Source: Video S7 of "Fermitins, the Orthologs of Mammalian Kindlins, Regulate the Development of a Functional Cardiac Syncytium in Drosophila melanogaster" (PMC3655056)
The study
The authors use RNAi and a mutant to test what the two Drosophila Fermitins (Fit1 and Fit2, orthologs of vertebrate Kindlin-2, an integrin-binding protein) do in heart muscle cells. The adult heart is a tube of paired cardiomyocytes in the abdomen, lining the dorsal cuticle.

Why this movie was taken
It shows the heart of a Hand-Gal4; UAS-Fit1 VDRC fly, in which the Hand-Gal4 driver expresses a Fit1 RNAi line in cardiomyocytes (also in pericardial nephrocytes and gut enterocytes). A companion movie shows a control carrying the RNAi line without the driver. Flies in these assays were females, 5-7 days old, with the ventral abdomen opened in artificial haemolymph to expose the heart, filmed over body segments A2 and A3. Single greyscale panel of transmitted-light-type video, with no fluorescent marker; this is the original video, not the frame-subtracted movement movie. 300 frames covering about 10 s (about 0.03 s per frame). No scale bar or printed clock; orientation is not stated.

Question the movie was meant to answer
How does the heart move over 10 s in this genotype, and how do movements in different regions of the field relate to each other over time?

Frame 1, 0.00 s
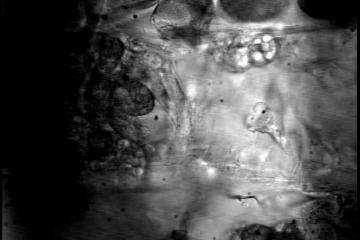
The adult fly heart is a muscular tube of paired cardiomyocytes under the dorsal cuticle, held by alary muscles and flanked by pericardial nephrocytes. It generates its own rhythm: normally, depolarization admits calcium, sarcomeres shorten and the tube narrows, then it refills through ostia. Gap junctions pass excitation from cell to cell so that neighbouring regions contract in concert. In other systems, Kindlins help activate integrins, anchoring myofibrils to the matrix and stabilising cell contacts. Here Hand-Gal4 drives Fit1 RNAi in cardiomyocytes, and the movie tests whether the regions still move together. Nephrocytes and gut enterocytes also express the RNAi, so an indirect contribution is possible.

The opened abdomen shows a longitudinally streaked, fibrous band beside a large rounded, granular cell, probably a pericardial nephrocyte; the band is my best candidate for heart wall, although alary or body-wall muscle could look similar without a marker. Other fibres cross the field, and the vacuole-filled cells nearby are probably fat body. No clear pair of walls bounds a lumen, but poor contrast, focus or dissection could explain that as well as the knockdown. A single frame cannot separate contraction from relaxation or reveal rhythm; the following frames must show which tissue moves actively and which is merely pulled.

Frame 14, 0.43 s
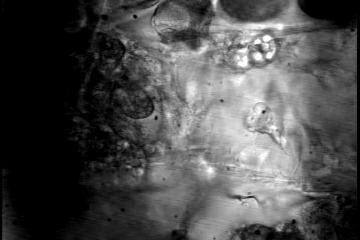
The fibrous band has just fired its first contraction of the movie. The band lies almost still at first, as expected in diastole, when calcium is low and sarcomeres are relaxed. The fibres crossing one of its ends shift first, by 0.30 s; between 0.30 and 0.37 s the whole band deforms, and by 0.43 s its parallel streaks are oblique and partly blurred. Its two ends are drawn toward each other along the streaks, by a few percent of the band's length, so the band is probably shortening actively rather than being pulled from outside. The onset within tens of milliseconds fits calcium-triggered shortening. No lumen can be traced, so narrowing of a tube cannot be measured.

The rounded, probable nephrocyte travels about as far as the band beside it, probably pulled through shared matrix attachments. The teardrop-shaped cell farther across the field hardly moves, so the strong motion is local so far. That could mean weak coupling between regions, or simply that this cell is not attached to this muscle; one beat onset cannot show a Fit1 effect.

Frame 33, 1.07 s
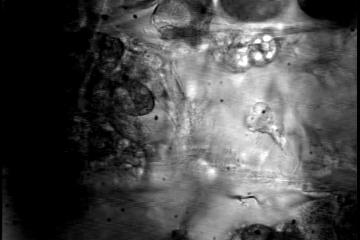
The band has relaxed, contracted again more weakly and relaxed, and this second beat did not start everywhere at once. The streaks are back by 0.54 s. At 0.64 to 0.77 s the fibres crossing one end of the band twitch by themselves and tug the band sideways, a local event that does not become a full beat. Then at 0.80 to 0.87 s the opposite end, next to the small rounded cells beyond the probable nephrocyte, moves first; the rest of the band shortens less than in the first beat, and the streaks are nearly restored at 1.07 s. Muscle at the two ends can therefore fire at different moments, as it might if excitation is not passed along reliably.

The two band onsets lie roughly half a second apart, so the tissue is still excitable under Fit1 RNAi, though two beats cannot establish regularity. The probable nephrocyte is displaced with each contraction and returns as the band relaxes, consistent with elastic tethering. The teardrop-shaped cell stays nearly still, so the motion is reproducibly local; it may simply not be attached to this muscle.

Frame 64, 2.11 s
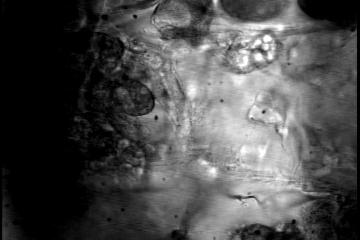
Three more regions have now moved while the fibrous band as a whole stays relaxed, so the tissues across this field are not working as one unit. The fibres crossing the band's end twitch at about 1.17 s. At 1.24 to 1.37 s the tissue beyond the teardrop-shaped cell's tail contracts and drags that cell toward it, keeping its rounded shape; the vacuole-filled cell does not follow. At about 1.64 s only the band's opposite end, by the small rounded cells, is pulled. Then from 2.05 s the teardrop-shaped cell is drawn the other way, toward the vacuole-filled cell, and those two cells move toward each other as though the muscle between them had shortened; by 2.11 s the teardrop-shaped cell is flattened and partly out of focus.

The band fires no full beat in this second, so its early half-second rhythm has not continued. The teardrop-shaped cell is evidently attached to moving muscle on two sides, and is a better reporter than I first thought. Poor gap-junction coupling after Fit1 loss could leave such small regions firing separately; ventral longitudinal or body-wall muscle twitches could also look like this.

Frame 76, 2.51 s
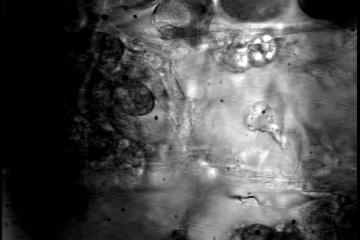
The second region has relaxed and the band has not followed, so these two contractions were probably separate events. The teardrop-shaped cell is most displaced at 2.14 s, begins to recover by 2.24 s, and at 2.31 s has its granular body and tapered tail back but still lies about a third of the way from rest; it creeps home over the next 0.2 s. The vacuole-filled cell settles sooner, by about 2.3 s. The fast phase fits a muscle that clears its calcium and lengthens within about 0.1 s. The slow tail is probably viscous drag and elastic recoil in the matrix holding the teardrop-shaped cell.

The fibrous band keeps its relaxed streaks throughout. A simple conduction delay is less likely, because a coupled heart tube would be expected to carry excitation this far in much less than 0.4 s. With the band's two earlier beats, which left the teardrop-shaped cell nearly still, each region has now moved without the other. Weak electrical coupling between cardiomyocytes after Fit1 loss would explain this, but a separate non-cardiac muscle remains possible.

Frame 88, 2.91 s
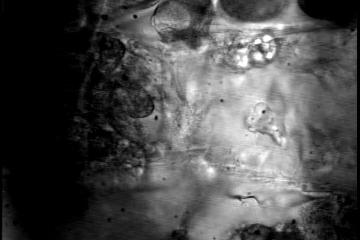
The fibrous band has begun a new full contraction, about 0.8 s after the second region's twitch, and this time a smaller local event came first. At 2.58 to 2.68 s the fibres crossing one end of the band and the tissue at its opposite end twitch together for about 0.1 s, bowing the streaks sideways without drawing the two ends together as a full beat does. The streaks straighten again by about 2.75 s. At 2.84 s the band deforms along its whole length and by 2.91 s it is curved and blurred, with the same fast onset as before, and the probable nephrocyte is dragged along.

At 2.88 to 2.91 s the tissue beyond the teardrop-shaped cell's tail also starts to move and draws that cell toward it, as at 1.3 s. That second motion, within 0.1 s of the band, is probably a contraction of its own, since the band's earlier beats did not produce it.

Full band onsets now lie about 0.5 s and then 2 s apart, with partial twitches between them. Pacemaker impulses that reach only part of the muscle would give this pattern, and failed conduction after Fit1 loss is one possible reason; dissection stress is another.

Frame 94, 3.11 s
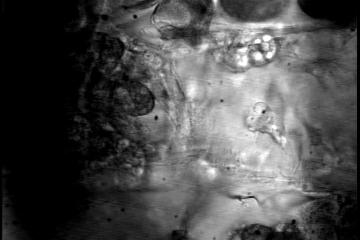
The fibrous band and the tissue beyond the teardrop-shaped cell's tail have contracted almost together and relaxed, the closest pairing so far. The tail-side tissue peaks at 2.98 s, about 0.03 s after the band, and carries the teardrop-shaped cell with it by about a third of the distance seen in the 2.1 s twitch and in a different direction, so a different muscle is probably pulling. The vacuole-filled cell moves much less than in that twitch, so the muscle between those two cells has probably not fired.

The band's streaks stay curved and blurred through 2.98 s, begin to straighten at 3.01 s and are back as near-parallel strands by 3.04 to 3.11 s. The shortened state lasts roughly 0.17 s and most of the recovery takes under 0.1 s, as in the first beat. Such prompt relaxation suggests that these cells still clear calcium quickly, probably by SERCA pumping it into the sarcoplasmic reticulum; any defect here would lie more in the timing or spread of beats. One near-coincidence cannot show coupling, because at 1.3 s the same tail-side tissue contracted with the band at rest.

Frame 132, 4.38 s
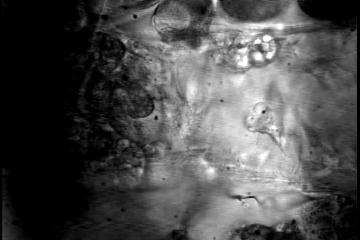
The fibrous band has fired a fourth full contraction after more than a second of rest. A brief local twitch of the fibres crossing its end, at about 3.44 s, does not spread; otherwise the streaks keep their relaxed arrangement from 3.11 to 4.28 s, then from 4.31 s they bend and break up. The probable nephrocyte is again pulled along as its upper outline fades, so the same muscle is probably shortening against the same attachments.

Full band onsets are now about 0.5, 2 and 1.5 s apart. This is an irregular rhythm with long diastolic pauses, and the partial twitches suggest that some impulses start locally and stop. Intermittent pacemaker firing would produce the pauses, as would impulses that often fail to cross weakened junctions; motion alone cannot tell these apart.

The teardrop-shaped and vacuole-filled cells stay almost still throughout, and so does the tissue beyond the teardrop-shaped cell's tail, which fired almost together with the band's last beat. That pairing has therefore not repeated. Each region on that side can stay silent through a band beat, although none has yet been identified as heart muscle rather than a separate muscle.

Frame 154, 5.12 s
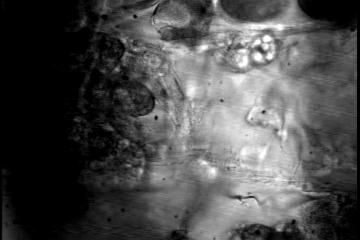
The second region has twitched again, just after a local twitch at one end of the band, so its event at 2.1 s was not a one-off. The band has relaxed from its fourth beat by 4.52 s. At 5.02 to 5.12 s the band's end by the small rounded cells is pulled for about 0.1 s, while the far half of the band scarcely moves and no full beat follows. As that pull ends, at about 5.09 to 5.12 s, the teardrop-shaped cell is abruptly drawn toward the vacuole-filled cell, which moves to meet it, and the fine branching fibres beyond them blur. The motion has the same direction as at 2.1 s, so the same muscle is probably shortening against the same attachments.

The local twitch could have triggered this one, but the same end of the band also twitched at about 1.64 and 2.64 s without any such response, so a chance sequence is as likely. With four full band beats to two large twitches here, the regions seem to follow separate rhythms, as expected if gap-junction coupling between cardiomyocytes were weakened by Fit1 loss. A repeating non-cardiac muscle could still produce this.

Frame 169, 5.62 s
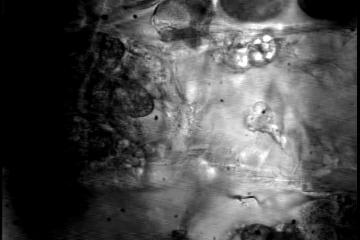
The second region has peaked and relaxed together with the tissue on its tail side, and the fibrous band has then fired a fifth full contraction. From 5.15 to 5.28 s the tissue beyond the teardrop-shaped cell's tail contracts as well, starting less than 0.1 s after the pull toward the vacuole-filled cell, so the teardrop-shaped cell is tugged from two sides. The band's end by the small rounded cells twitches a second time at about 5.25 s. The teardrop-shaped cell regains its granular body and tail by about 5.35 s.

Three regions have thus fired within a quarter of a second while the main band rested. Its streaks straighten after the local tug, then bend and break up from 5.59 s, and the probable nephrocyte is pulled along as before. The band's beat comes about 0.5 s after the twitch beside the vacuole-filled cell began, against about 0.8 s after the earlier one. Such delays are long for normal conduction in a fly heart, and the fourth band beat had no large twitch before it, so separate rhythms still fit best. Very slow or failing conduction after Fit1 loss, or stretch from one muscle triggering another, remains possible.

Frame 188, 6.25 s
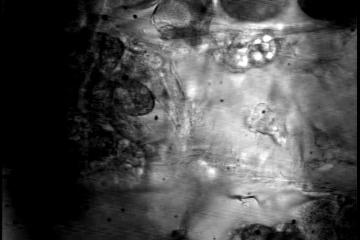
The tissue beyond the teardrop-shaped cell's tail has contracted again while the fibrous band and the second region rest. The band is still shortened at 5.72 s, but by 5.82 s its strands are near-parallel again and the probable nephrocyte has its full outline back. The fibres crossing the band's end then twitch by themselves at about 6.12 s. From 6.19 s the tail-side tissue shortens, and by 6.25 s the teardrop-shaped cell is dragged toward it, its dome fainter but not flattened.

This is the motion of 1.3 and 2.98 s, not that of 2.1 and 5.1 s: the teardrop-shaped cell moves away from the vacuole-filled cell rather than toward it, and the vacuole-filled cell hardly moves. A different muscle is therefore probably pulling.

The tail-side onsets are now about 1.7, 2.2 and 1.0 s apart, so that region is irregular too. Two regions flanking the same cell can thus fire together, as near 5.2 s, or separately, as here. Uncoupled cardiomyocytes after Fit1 loss would do this, and so could independent muscles outside the heart wall.

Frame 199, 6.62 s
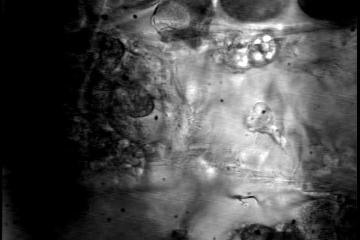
The tail-side tissue has relaxed, and the fibrous band has then fired a sixth full contraction. The teardrop-shaped cell is back near its resting place by 6.32 to 6.39 s, so the muscle pulling on it lengthened within about 0.1 s. At 6.42 to 6.52 s the fibres crossing the band's end twitch and tug the band slightly sideways. The streaks partly settle, then from 6.59 s the whole band shortens; by 6.62 s its strands are bent and broken up and the probable nephrocyte is pulled along, while the teardrop-shaped cell does not move.

A local twitch shortly before a full beat was also seen at 0.74 and 2.64 s, with the band following after about 0.1 to 0.2 s. Excitation that starts among the crossing fibres might therefore sometimes reach the band late. The crossing fibres also twitched without a band beat, at about 1.17, 3.44 and 6.12 s, so any such link is unreliable. Intermittent conduction between poorly coupled cardiomyocytes, possibly through Fit1 loss, would look like this; so would two unrelated muscles that occasionally fire close together.

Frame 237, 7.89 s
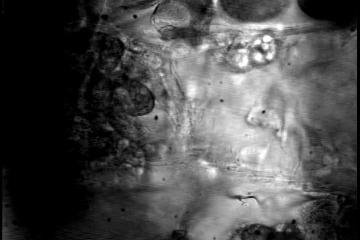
Three regions have fired in turn while the fibrous band stays without a full beat. The band relaxes from its sixth beat by 6.82 s. At 7.36 to 7.42 s and again at 7.66 to 7.73 s its end by the small rounded cells twitches alone, drawing that end of the streaks sideways while the far half scarcely moves. Between these, at 7.42 to 7.56 s, the tissue beyond the teardrop-shaped cell's tail contracts and drags that cell toward it. By 7.89 s the second region has begun its third large twitch: the teardrop-shaped cell is pulled toward the vacuole-filled cell and loses its dome.

The local pairs at the rounded-cell end, about 0.2 to 0.3 s apart here and near 5.1 s, show muscle that can fire twice without recruiting the rest of the band. The second region's large twitches come about 3 and 2.8 s apart, much less often than the tail-side tissue or the band. Each region thus keeps its own irregular schedule, which fits local pacemakers or intermittent conduction between poorly coupled cardiomyocytes, possibly through Fit1 loss, though separate muscles are not excluded.

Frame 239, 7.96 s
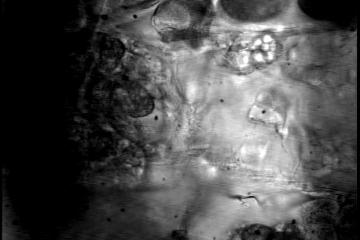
The fibrous band has fired its seventh full contraction while the second region is still contracted, so the two now shorten almost together. The teardrop-shaped cell began to flatten by 7.89 s and is at its greatest displacement at 7.96 s, broad and flat, with a faint dome separated from its body; the vacuole-filled cell has moved toward it. The band starts at 7.93 s, within about 0.05 s of the second region's onset, and its strands are bent and broken up by 7.96 s as the probable nephrocyte is pulled along.

This is the first overlap of these two regions: the large twitches at 2.1 and 5.1 s came about 0.8 and 0.5 s before the next band beat. A lag this short could be ordinary conduction through a junction that works on this occasion, or two separate rhythms coinciding. The shortening lag fits drifting pacemakers, but three pairings are very few, and the second muscle is still unidentified.

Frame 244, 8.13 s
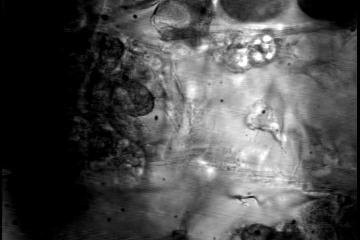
Both muscles now relax, the second region about 0.07 s ahead of the band. The teardrop-shaped cell is still broad and flat, with a faint, detached dome, through 7.99 s. It narrows from 8.03 s and has most of its granular body and tapered tail back by 8.09 s, although its last return is slower, as after the 2.1 s twitch. The vacuole-filled cell and the branching fibres beyond it settle over the same frames. The band is most shortened at 8.03 s; its strands start to re-form at about 8.06 s and are near-parallel by 8.13 to 8.16 s, when the probable nephrocyte's upper outline is clear again.

The two contractions overlapped for about 0.1 s, and each had its usual time course, about 0.17 s at half height for the band and for the vacuole-filled cell. Contracting together neither prolonged nor weakened either one. A lag that falls from about 0.8 s to near-overlap fits two drifting rhythms, although variable conduction across weak junctions, or a separate muscle, remains possible.

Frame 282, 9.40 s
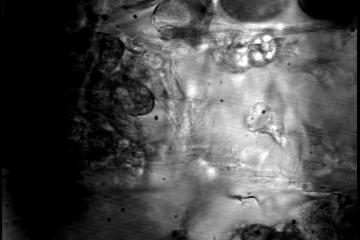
The fibrous band has fired an eighth full contraction and relaxed, and the tissue beyond the teardrop-shaped cell's tail has contracted just after it, while the second region stayed quiet. The fibres crossing the band's end twitch alone at 8.13 to 8.19 s and again at about 8.83 s. At 8.90 to 8.96 s the band's opposite end, by the small rounded cells, leads the beat, which explains why one strand is still fairly straight at 8.96 s; the whole band is shortened at 9.03 s and relaxed by about 9.17 s.

From 9.06 s the tail-side tissue shortens, and at 9.13 s it has dragged the teardrop-shaped cell toward it, with the dome and tail kept; it has relaxed by about 9.25 s. The crossing fibres twitch once more at about 9.26 s. The vacuole-filled cell moves only slightly and the teardrop-shaped cell never flattens, so the band does not need the second region to trigger it.

The tail-side tissue follows the band by about 0.13 s here, but it has also fired with the band at rest. A link that sometimes works, or separate rhythms, fits this better than steady conduction.

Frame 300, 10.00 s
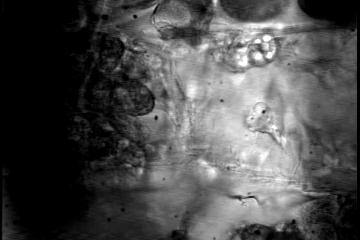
All the regions rest for most of this last stretch, and in the final frame the fibrous band probably begins a ninth contraction. From 9.40 to 9.97 s the band's strands stay near-parallel, the probable nephrocyte keeps its outline and the teardrop-shaped cell keeps its dome and tail; only the folds beyond that cell stir slightly near 9.93 s. At 10.00 s the strands soften a little, as in the first moments of earlier beats, about 1.1 s after the previous onset.

Over 10 s the band fired eight full beats, the muscle between the teardrop-shaped and vacuole-filled cells three large twitches, and the tissue beyond the teardrop-shaped cell's tail six contractions, while each end of the band also twitched alone. These sometimes coincided, but none reliably led another. Each contraction is brief and each relaxation prompt, so the irregularity lies in timing and spread. Cardiomyocytes poorly coupled after Fit1 loss would explain this, but the movie alone cannot identify every moving fibre as heart or tie the pattern to the knockdown.

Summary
The fly heart sets its own rhythm. Calcium shortens the cardiomyocytes, and gap junctions normally spread excitation so that neighbouring regions contract together. Here at least five small regions contracted on different schedules. The fibrous band, probably heart wall, gave eight full beats, with onsets near 0.3, 0.8, 2.8, 4.3, 5.6, 6.6, 7.9 and 8.9 s, and a ninth probably began at 10.0 s. Intervals ranged from 0.5 to 2 s, and full beats lasted about 0.15 to 0.2 s. The probable nephrocyte beside it was pulled along and returned. The muscle between the teardrop-shaped and vacuole-filled cells twitched strongly three times, near 2.1, 5.1 and 7.9 s. The tissue beyond the teardrop-shaped cell's tail contracted six times, near 1.2, 2.9, 5.1, 6.2, 7.4 and 9.1 s. The end of the band by the small rounded cells and the fibres crossing its other end also twitched alone, often without a full beat. All relaxed promptly, so the irregularity is in timing and spread. Poor coupling after Fit1 loss could explain this.

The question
The movie answers it well for movement. Motion is intermittent, irregular and regional. At 1.3 and 6.25 s only the tail-side tissue contracts; at 2.14 s only the second region; at 4.4 and 5.7 s the band beats while both rest; at 1.64 and 7.39 s only one end of the band is pulled. Some events nearly coincide (band and tail-side tissue at 2.9 s, band and second region at 7.95 s), but no order repeats reliably. Motion in different moving parts of the field was only weakly correlated (median 0.19). In the companion control (Video S5) it was strongly correlated (0.78), with regular beats at about 3 per second. That supports asynchronous contraction in this fly. It does not prove the cause: another film of this genotype (Video S3) beat at about 1 per second with its parts moving together, electrical coupling is not measured, and the moving fibres are not all identified as heart. Fly heart walls have helically wound muscle, with a ventral longitudinal muscle layer beneath and alary muscles attached at the sides [PMC10822924].

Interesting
1. The band and the second region each shorten along their own length, side by side: the band's ends converge, and the teardrop-shaped and vacuole-filled cells approach each other, while the two regions do not close on one another. They may be neighbouring wall segments with fibres running round the tube, rather than opposite walls. If so, adjacent cardiomyocytes have lost coordination. Confidence is low to moderate. Label the cardiomyocytes with GFP, film the same field, then stain actin and junction proteins.

2. Local twitches at the band's ends sometimes came just before a full beat (0.74, 2.64, 6.45 s) and often stopped there (1.17, 1.64, 3.44, 6.12, 7.39 s). This could be excitation that starts locally and often fails to spread, or unrelated muscles. Confidence is low. Record calcium in all regions for minutes, cross-correlate the traces, and pace one end to see how often the rest follows.

3. The tethered cells return to nearly the same place after each pull, and the teardrop-shaped cell shows a fast return followed by a slow tail of about 0.2 s. Viscoelastic matrix attachments probably persist despite the knockdown. Confidence is moderate for recoil, low for its basis. Stain Pericardin and integrin, measure Fit1 loss, and cut attachments by laser.

